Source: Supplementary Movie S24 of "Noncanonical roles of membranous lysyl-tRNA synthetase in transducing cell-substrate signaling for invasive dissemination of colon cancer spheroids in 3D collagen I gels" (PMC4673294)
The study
The authors embed spheroids of human colon cancer cells with different KRS levels in 3D collagen I gels (2 mg/ml), film them, and test how KRS and signalling proteins (FAK, ERK1/2, paxillin) affect cell behaviour.

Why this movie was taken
It most likely belongs to the series in which HCT116 cells were given control or FAK-carrying adenovirus. By its place in the series it would show a KRS-suppressed (shKRS) clone given wild-type FAK, but the surviving caption list stops before this movie, so the clone and treatment are unsure. If it is S25, it belongs to the next series, on ERK1 and/or paxillin expression. One panel, greyscale transmitted light, no fluorescent marker; two spheroids are in view in the gel. Imaging began about 3 h after embedding. The printed clock runs from 00:00 to 001.05:59, read as 1 day 5 h 59 min (about 30 h); the frame interval is unclear. Scale bar 40 µm.

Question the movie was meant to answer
How do the spheroids' outlines and positions change over time, and do any cells leave them?

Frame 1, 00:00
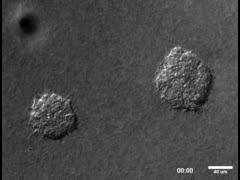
Each spheroid is a cohesive ball of human colon cancer cells, probably HCT116, held together by cadherin-based junctions and surrounded by a collagen I mesh that its outer cells can grip through integrins. In epithelial cancers generally, escape from such a cluster requires rim cells to extend protrusions, build integrin adhesions that signal through FAK, paxillin and ERK, pull on or cut the fibres, and loosen their hold on neighbours. In other work KRS supports this signalling at the cell-matrix contact, so suppressing it should keep spheroids compact. If this is the shKRS clone given wild-type FAK, the film tests whether restoring FAK is enough to bring dissemination back.

About 3 h after embedding, both colonies are still intact: one is roughly 75 µm across, the other about 90 by 105 µm, and no cell lies clearly detached in the gel nearby. The larger one has a blunt bulge of cells on one side, which could be an early outgrowth or simply the shape it had when embedded. Fine spikes fringe parts of both rims, most clearly on the smaller spheroid; they are probably thin protrusions probing the collagen, although fibres drawn taut against the surface would look similar in unlabelled relief contrast. Outer cells may therefore already be engaging the matrix, but invasion has not visibly begun.

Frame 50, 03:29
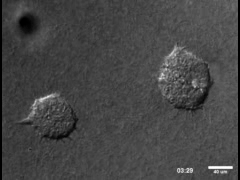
The smaller spheroid has begun to send a protrusion into the collagen. One rim cell, or perhaps a small group, extends a tapering process about 25-30 µm long; it is little more than a stub at 02:29, clearly out by 02:59 and still there at 03:29. Actin polymerisation probably drives it along the fibres, with integrin adhesions (where FAK and paxillin act) keeping it anchored, though no marker shows them here. Its base remains joined to the spheroid, so no cell has left.

Both colonies also tighten: their ragged rims become smoother, with straighter stretches between pointed, spiky sites, as expected if actomyosin pulls the surface taut between collagen anchors. The larger spheroid narrows slightly and its blunt bulge sharpens to a spiked tip, which favours a gripping site over a passive leftover shape, but it hardly advances. From about 02:29 a brighter patch stands out inside this spheroid; it could be a rounding or dying cell, or a small cavity.

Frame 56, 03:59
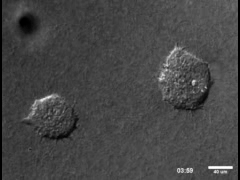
The smaller spheroid partly withdraws its protrusion: the tip pulls back about 10 µm in half an hour, leaving a shorter, broader point still joined to the rim. The leading cell has probably lost its outermost grip on the collagen, so actomyosin contraction outpaces actin-driven extension, although a thin tip slipping out of focus could exaggerate the loss. Such extend-and-retract cycles are common in cells probing a matrix, so this first protrusion was not yet a committed escape.

In the larger spheroid, the bright patch condenses into a sharp body about 7-9 µm across, with two smaller bright specks nearer the rim. This makes a shrinking, fragmenting apoptotic cell more likely than a cavity, but no death marker confirms it. The spiked tip holds its place while the rim on either side becomes smoother and more sharply bounded, consistent with continued tension around an anchored site. No cell has left either colony.

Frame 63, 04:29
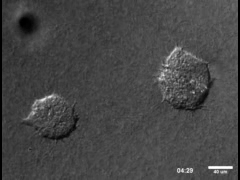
In the larger spheroid, the suspected dying cell no longer stands out as one compact body. By 04:29 only dimmer granules remain at its site, with a few small bright specks toward the rim. Break-up of an apoptotic cell would fit, and neighbours in other epithelia can engulf such debris, but uptake is not visible here and the body may simply have rolled or moved out of focus within the half hour.

The same colony's rim gains pointed sites: a short spike emerges on the lower flank, the shoulder opposite the bulge sharpens to a corner, and fine spikes lengthen along the side between bulge and new spike. Rim cells are probably gripping collagen at more places while actomyosin tightens the edge between them.

The smaller spheroid stops retracting its protrusion. The tip holds and the base broadens into a straighter-sided wedge, suggesting a surviving anchor now bearing load. No cell has left either colony.

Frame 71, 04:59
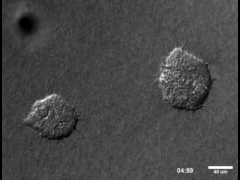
The rim cells swap one set of contacts with the collagen for another, without any net advance. In the larger spheroid, the lower-flank spike seen at 04:29 has shrunk to a stub by 04:59, and the rim from there to the bulge rounds out as its fringe shortens. Those grips were therefore probably short-lived, with local tension easing as they let go. The bulge's tip also blunts, yet a thin spike about 10 µm long extends beside it, and on the opposite flank a broad bump draws out into another spike of similar length. Both are most likely fresh actin-based probes, although a collagen fibre coming into focus is possible.

The smaller spheroid's wedge becomes blunter and its tip draws back a few micrometres, so its anchor holds less firmly than I suggested. On its opposite side, a curved process gives way to several finer spikes. Brighter creases inside this colony may mark shifting cell borders, or a slight focus change.

In the larger colony, the granules at the suspected death site become more scattered, which fits debris breaking up but does not prove it. No cell has left either colony.

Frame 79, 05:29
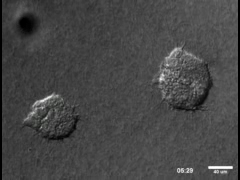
The larger spheroid moves its probing of the collagen to a different part of its rim. Its cells push out a short, tapered process about 10 µm long on a side that had only a fine fringe, and a thin spike lengthens from the corner below it. Meanwhile the spike on the opposite flank collapses into a low, broad fringe. Local actin assembly probably drives the new probes while weakly held ones retract, although the faint line running on from the lower spike could be a collagen fibre under tension. The thin spike beside the bulge persists, so not every contact is short-lived.

At the suspected death site, the sharp specks near the rim are gone, leaving a diffuse granular area. Debris dispersal, uptake by neighbours or movement out of focus would all fit.

The smaller spheroid's wedge keeps its reach while its upper side hollows inward, as expected if contraction pulls against a tip that still holds. Both colonies stay cohesive; no cell has left.

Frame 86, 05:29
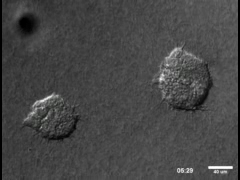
Neither spheroid visibly changes, because the clock still reads 05:29 and this is the same recorded moment shown again. Every rim spike, the smaller colony's wedge and the granular area at the suspected death site match the previous view. No biological time has passed, so this stillness is not evidence that the adhesions are stable or that the cells have stopped probing the collagen. Whether the larger spheroid's new process and lower spike hold or retract can only be judged once the clock advances. At this time point both colonies remain cohesive, and no cell has left.

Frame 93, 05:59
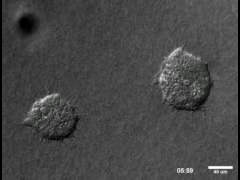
The larger spheroid keeps tension on its rim while exchanging weak grips for others. The bulge draws into a sharper peak beneath its persistent thin spike, and the edge leading to the neighbouring shoulder straightens, as expected if actomyosin pulls between collagen anchors. The lower spike that lengthened by 05:29 shrinks to a stub and its faint line disappears, so that contact probably let go. The process above it persists but is now more splayed, with a fine strand slanting from its tip back toward the rim.

Inside this colony, bright granules sharpen again within the diffuse granular area. Material moving through the focal plane now seems likelier than complete dispersal or uptake, though new vesicles are possible. A ring-like body about 8-10 µm across also becomes clearer nearby, perhaps a vacuole or rounded cell.

The smaller spheroid's wedge tapers to a finer tip without gaining reach, while short spikes stand out more clearly around its opposite and lower rim. Probing thus continues without advance, and no cell has left.

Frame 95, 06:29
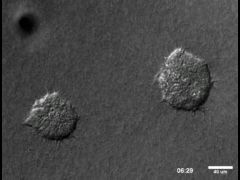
The smaller spheroid starts working a second stretch of its rim. The smooth upper edge breaks into two small peaks that push out a few micrometres, and one rises to meet a thin spike that was already faintly visible ahead of it. A probe that gripped the collagen, with rim cells then bulging or being drawn along it, would explain this. A deeper crease between this edge and the wedge suggests contraction folding the surface or a cell border becoming more distinct. The wedge tip stays put, so its anchor still holds, while the fringe on the upper opposite side thins.

The larger spheroid lets go of its longest-lasting grip: the thin spike beside the bulge is largely lost and the peak blunts, so that contact was durable but not permanent. The splayed process collapses toward the rim as a short spike reappears at the corner below, and on the opposite flank a curved process about 10 µm long grows from the low fringe left at 05:29, so that site is probed again. Inside, the ring-like body is no longer distinct and fewer bright granules remain, which fits either shifting focus or real turnover. No cell has left either colony.

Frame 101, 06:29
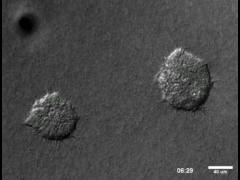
Neither spheroid changes here: the clock still reads 06:29 and the same recorded moment is repeated, so the stillness says nothing about how stable the adhesions are.

The held view does show how unevenly the larger colony engages the collagen. Its lower flank carries a tuft of fine, partly branching strands reaching roughly 10-15 µm into the gel, while neighbouring stretches of rim are nearly bare. The rim cells there probably extend several thin actin-based probes from one site, although some of the strands could be collagen fibres gathered toward a gripping point; unlabelled relief contrast cannot separate the two. Shorter strands already fringed this stretch at 03:59-05:59, so the cells here have probed one patch of matrix for hours while spikes elsewhere came and went.

The smaller colony's wedge and paired peaks are as before, and no cell has left either spheroid.

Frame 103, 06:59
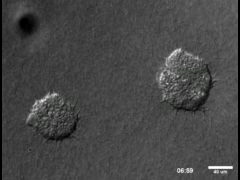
The smaller spheroid loses the anchor that kept its wedge drawn out. The pointed tip pulls back about 5 µm and its former site rounds into a blunt lobe, as expected when integrin grips release and cortical tension and cell-cell adhesion reshape the edge. The paired peaks beside it also soften, so that second stretch of probing has not become an outgrowth.

In the larger spheroid, the splayed process and its slanting strand give way to a rounded edge with a faint granular fringe, perhaps a thin ruffle or blebs. A notch deepens between this edge and the bulge, suggesting that the cell groups on either side are rounding up separately while staying joined. The tuft on the lower flank persists, and fine spikes become clearer near the opposite process, so grip is lost locally rather than everywhere.

Inside, a pair of bright granules now lies about 6-7 µm nearer the rim; if it is the same pair, material is shifting within the colony. No cell has left.

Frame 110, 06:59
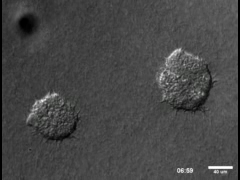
Neither spheroid changes, because the clock still reads 06:59 and the same recorded moment is repeated. The stillness therefore does not show that the smaller colony's blunt lobe has stabilised after losing its anchor, or that the larger colony's notch has stopped deepening.

The held view also gives no sign that the larger spheroid's grip reaches far into the gel. Very faint streaks run outward below its lower flank for perhaps 15-20 µm beyond the tuft's strand tips, and in other gels cells pulling through integrin adhesions commonly align collagen fibres this way. Here, however, streaks lay in the same places by 00:59, before the tuft grew, and they are no stronger now. They are therefore more likely pre-existing gel texture, or an image-compression pattern, than fibres newly drawn taut by these rim cells. Any pull the tuft exerts is not visible beyond its own strands. No cell has left either colony.

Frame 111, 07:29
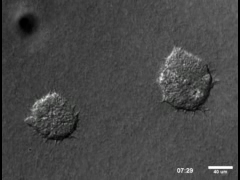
The larger spheroid pulls its rim taut again and reverses the separation I suggested at 06:59: the notch beside the bulge largely fills, so the two cell groups are not rounding up apart. The bulge redraws into a peak about 10 µm from its former tip, and straight edges run from it and from the lower corner, as expected if actomyosin pulls between new and surviving collagen anchors. The ruffle-like fringe shrinks, while spikes lengthen on the opposite side.

The lower-flank tuft persists, but the faint streaks in the gel beyond it still do not sharpen, so nothing shows it loading distant fibres. Inside, granules gather into a brighter cluster and a smooth pale patch about 10-13 µm across appears at the rim, perhaps a rounded cell or a blister; focus could contribute to both.

The smaller spheroid re-extends its blunt lobe by roughly 3-4 µm into a narrow point, so this site resumes probing after losing its grip. No cell has left either colony.

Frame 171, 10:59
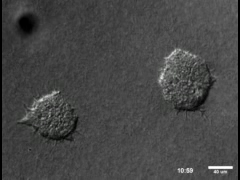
The smaller spheroid now makes its most sustained push into the collagen since its first protrusion pulled back. Its blunt wedge narrows gradually to 08:59, advances fastest between then and 10:29, and holds to 10:59 with the tip about 11 µm farther out. The leading cell, or a small group, has probably kept enough integrin grip for actin-driven extension to outpace retraction. Beside it, the upper rim straightens between the wedge and a peak that appears by 09:59, with spikes along the edge, as expected if actomyosin spans two anchors. The base remains joined, so this is still outgrowth, not escape.

The larger spheroid gains no ground. Its lower corner lets go after 08:59 and rounds off, and the opposite process lengthens by 08:29, then shortens, while the lower-flank tuft persists. The pale rim patch fades by about 08:59, suggesting a transient blister or a focus effect. The granule cluster condenses at 10:29, then dims, leaving the suspected death unresolved. No cell has left either colony.

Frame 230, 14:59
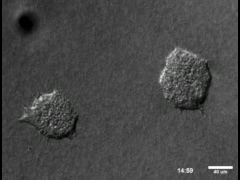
The rim cells concentrate their hold on a few durable grips while most fine probes shrink. The smaller spheroid's wedge tip stays within a few micrometres of its position for the full four hours, its longest hold so far, so its integrin adhesions probably resist the colony's pull without being renewed farther out. By 14:59 several spikes beside it have shortened, the taut upper edge is an uneven hump, and a process that reached about 12 µm on the far side at 12:29 has shrunk back.

The larger spheroid re-forms the notch beside its bulge, at nearly the place where it filled at 07:29. The edge folds inward while the bulge holds out a thin spike, visible from 11:29 and about 10-13 µm long around 12:59-13:29, but it is still indented after that spike has gone by 14:59. A weak or contractile boundary between two cell groups therefore fits better than a passing pull by the spike alone. The opposite process retracts by 12:59, but a faint strand stays in the gel: a retraction fibre or a collagen fibre. The lower tuft thins to mainly its branched strand, though slight focus change may exaggerate the loss of fringe. No cell has left.

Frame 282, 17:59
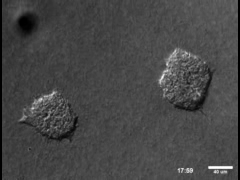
The smaller spheroid keeps its main grip for three more hours without turning it into invasion. The wedge tip stays within a few micrometres of its 14:59 position, so its hold now spans about seven hours, but the base remains joined. A lasting integrin anchor therefore does not by itself pull a cell free, probably because cell-cell adhesion still balances the traction. From about 16:29 a brighter cleft crosses the colony's middle, perhaps a shifting cell border, and the lower rim arches smoothly inward between two spikes, as expected under tension between anchors.

The larger spheroid keeps cycling its probes. A thin spike regrows at its bulge, reaches about 10 µm by 15:59, holds to 16:59 and is gone by 17:59. Renewed use of this spot suggests a favoured protrusion site or a reusable collagen track. Beside it the notch sharpens into a step by 15:59 and persists, consistent with the adjoining cell groups rounding separately. The lower tuft loses its side spike and thins, while a short process regrows on the opposite flank by 17:59. No cell has left.

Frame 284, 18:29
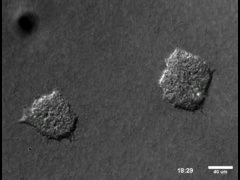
The larger spheroid changes most inside. Near the rim above its lower tuft, loosely scattered bright granules give way within half an hour to one compact, highly refractile body about 5 µm across, and the dark edge beside it becomes fainter. A cell fragment condensing as it dies would fit, as would a granule rolling into focus. This resembles the earlier condensing and dimming, so it does not settle whether cells are dying.

This colony's outline otherwise barely moves. The notch stays open, the rim between it and the bulge swells slightly, and the regrown process on the opposite flank and the branched lower strand hold.

The smaller spheroid keeps its wedge tip in place while the gap between the wedge and the spike beside it fills in, probably as thin lamella spreads between two grips. Its lower rim still arches inward, now between clearer spikes, so those anchors probably keep bearing load. The central cleft dims and breaks up but can still be traced, so a shifting cell border remains possible. No cell has left.

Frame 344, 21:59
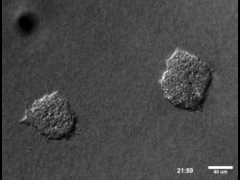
The smaller spheroid holds its long-lived grip, now for about eleven hours, while cells fill in behind it. The wedge tip barely moves, but granular cell bodies come to occupy much of the smooth area at its base, mostly after 20:59, leaving a narrower cone. Cells are probably being drawn toward the anchor collectively, still bound to neighbours, although the smooth lamella could simply have retracted. The adjoining edge straightens between spikes, while the clear lower-rim spikes shrink, so grip weakens there.

The larger spheroid's notch shallows by 19:59, then reopens as a sharper cleft by 20:59 and persists, as expected if contractile cell groups tighten separately while remaining joined deeper in. Its opposite process thins and the branched lower strand fades.

The refractile body dims at 18:59, brightens at 19:29, then dims again after 19:59. This reversal favours a granule turning or crossing focus over the progressive condensation of a dying cell. No cell has left either colony.

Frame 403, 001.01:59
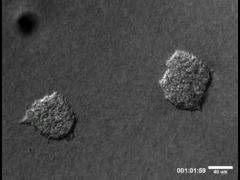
The rim cells of the larger spheroid redistribute tension without moving outward. From about 23:59, the lower corner draws into a sharper point at the base of the faint strand, so that site probably still carries load, although the earlier note recorded the strand fading. Both edges beside the cleft straighten and the pointed tip of one lobe flattens, as expected if actomyosin tightens the surface between surviving anchors. The cleft stays open, but the lobes remain joined.

Inside this colony, the granules flare once more at 22:29, then dim. By 23:59 a smoother oval region, roughly 12-16 by 30 µm, occupies their place, and it persists with a clearer border. It could be an enlarged cell, a small cavity or a change in the focal slice.

The smaller spheroid keeps its wedge anchored, now for about fifteen hours. At the wedge's base, a rounded body about 11 µm across gains a distinct outline, probably a cell nearest the anchor, though a large vacuole is possible. No cell has left.

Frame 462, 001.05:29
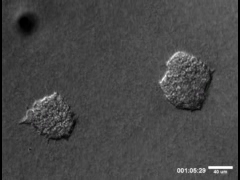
The larger spheroid's rim cells let go of one site and strengthen another. The strand below its lower corner disappears and the corner becomes blunter, so the load I assigned there has probably been released. The process on the upper flank opposite the cleft stands out more by 03:59 and ends in a small fork, consistent with renewed actin-driven probing. The upper lobe's flattened tip rounds into a dome by 03:59, as expected if cortical tension and cell-cell adhesion reshape an edge with fewer anchors. The cleft remains, but the lobes stay joined.

Inside, the smooth oval region loses its border and turns granular again by about 03:59. This makes a lasting cavity less likely than a moving cell or a focal shift.

The smaller spheroid holds its wedge tip, now for about nineteen hours, while the dark fringe on its far lower rim shrinks. About 29.5 h into filming, persistent grip has still not become dissemination: no cell has left either colony.

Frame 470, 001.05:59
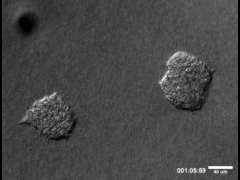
Both spheroids hold their outlines over this last half hour, so no grip is visibly gained or lost. The smaller colony keeps its wedge tip in place, and the larger one keeps its open cleft and the forked process opposite it. Only the larger colony's interior changes slightly: creases stand out more in the upper lobe beside the cleft and granules regroup, probably because cells or their contents shift within the cluster, although a small focus change could do the same.

At about 30 h, rim cells have repeatedly probed and gripped the collagen, and one anchor has lasted about nineteen hours, yet no cell has left either colony. The cells therefore engage the matrix without dispersing, probably because cell-cell adhesion still outweighs traction. If these are shKRS cells given wild-type FAK, FAK did not visibly restore dissemination in these two spheroids, but the treatment is unconfirmed and no control is shown alongside.

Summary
Cancer cells in each spheroid hold one another through cell-cell adhesion while rim cells probe the surrounding collagen. Protrusions probably extend by actin assembly, grip through integrins and bear actomyosin tension, though no marker shows these molecules. At 00:00 both colonies are compact with ragged rims. By 03:29 the rims smooth and the smaller colony sends out a process of about 25-30 µm, which partly withdraws by 03:59 and rounds to a blunt lobe by 06:59. The same region re-extends, and from about 10:29 its tip stays within a few micrometres to the end, about nineteen hours. Cell bodies appear to fill in behind it by 21:59.

The larger colony cycles short spikes without advancing. Its notch appears by 06:59, largely fills at 07:29, re-forms by about 12:59 at nearly the same place and then never refills; after shallowing briefly near 19:59 it is an open cleft from about 20:59. Fine rim spikes become sparser in both colonies. At 001.05:59 (about 30 h) both remain cohesive.

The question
The movie answers the descriptive question fairly clearly for these two spheroids: their outlines remodel, their positions barely change, and no cell visibly leaves. Frames 00:00, 06:59, 12:59 and 001.05:59 show the larger colony becoming slightly smaller in outline and cleft on one side. Frames 05:29, 06:59, 17:59 and 001.05:59 show the smaller colony's wedge retract, re-extend and hold while its base stays joined. New views come only every half hour, and a cell leaving above or below the focal plane could be missed. In a companion movie of the same length, by file order the parental cells with control virus, the spheroid spreads and elongated cells separate from it by about 22 h, so a similar escape in this plane should have been recognisable. Two other companions, by order within the KRS-suppressed series and one of them given wild-type FAK, also stay compact. These assignments are inferred, so whether FAK, or ERK1 and paxillin, restores dissemination is not settled here.

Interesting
1. Neither spheroid visibly expands in 30 h. The larger one's outline shrinks from about 93 by 106 µm to about 84 by 95 µm, a loss of roughly 15-20% in projected area, while the smaller one's area falls by less than 10%. Compaction, loss of the ragged fringe, slow division or cell loss could explain this. I am fairly sure of the measurement but unsure of the cause, since growth in depth is invisible. Confocal volume with a nuclear label, EdU and a caspase reporter would separate these.

2. Many fine spikes give way to one lasting anchor, at a site used before. Adhesions may mature there, or the local collagen may guide reuse. The persistence is clear, but the cause is a guess. Paxillin-GFP with collagen reflection imaging, then laser cutting of the wedge, would test its load.

3. The larger colony's cleft recurs at nearly the same place and, once back at about 12:59, lasts some seventeen hours. A weak junctional boundary could let contractile cell groups round up separately. I am fairly confident of the recurrence, less so of the mechanism. E-cadherin and myosin imaging, with local myosin inhibition, would test it.

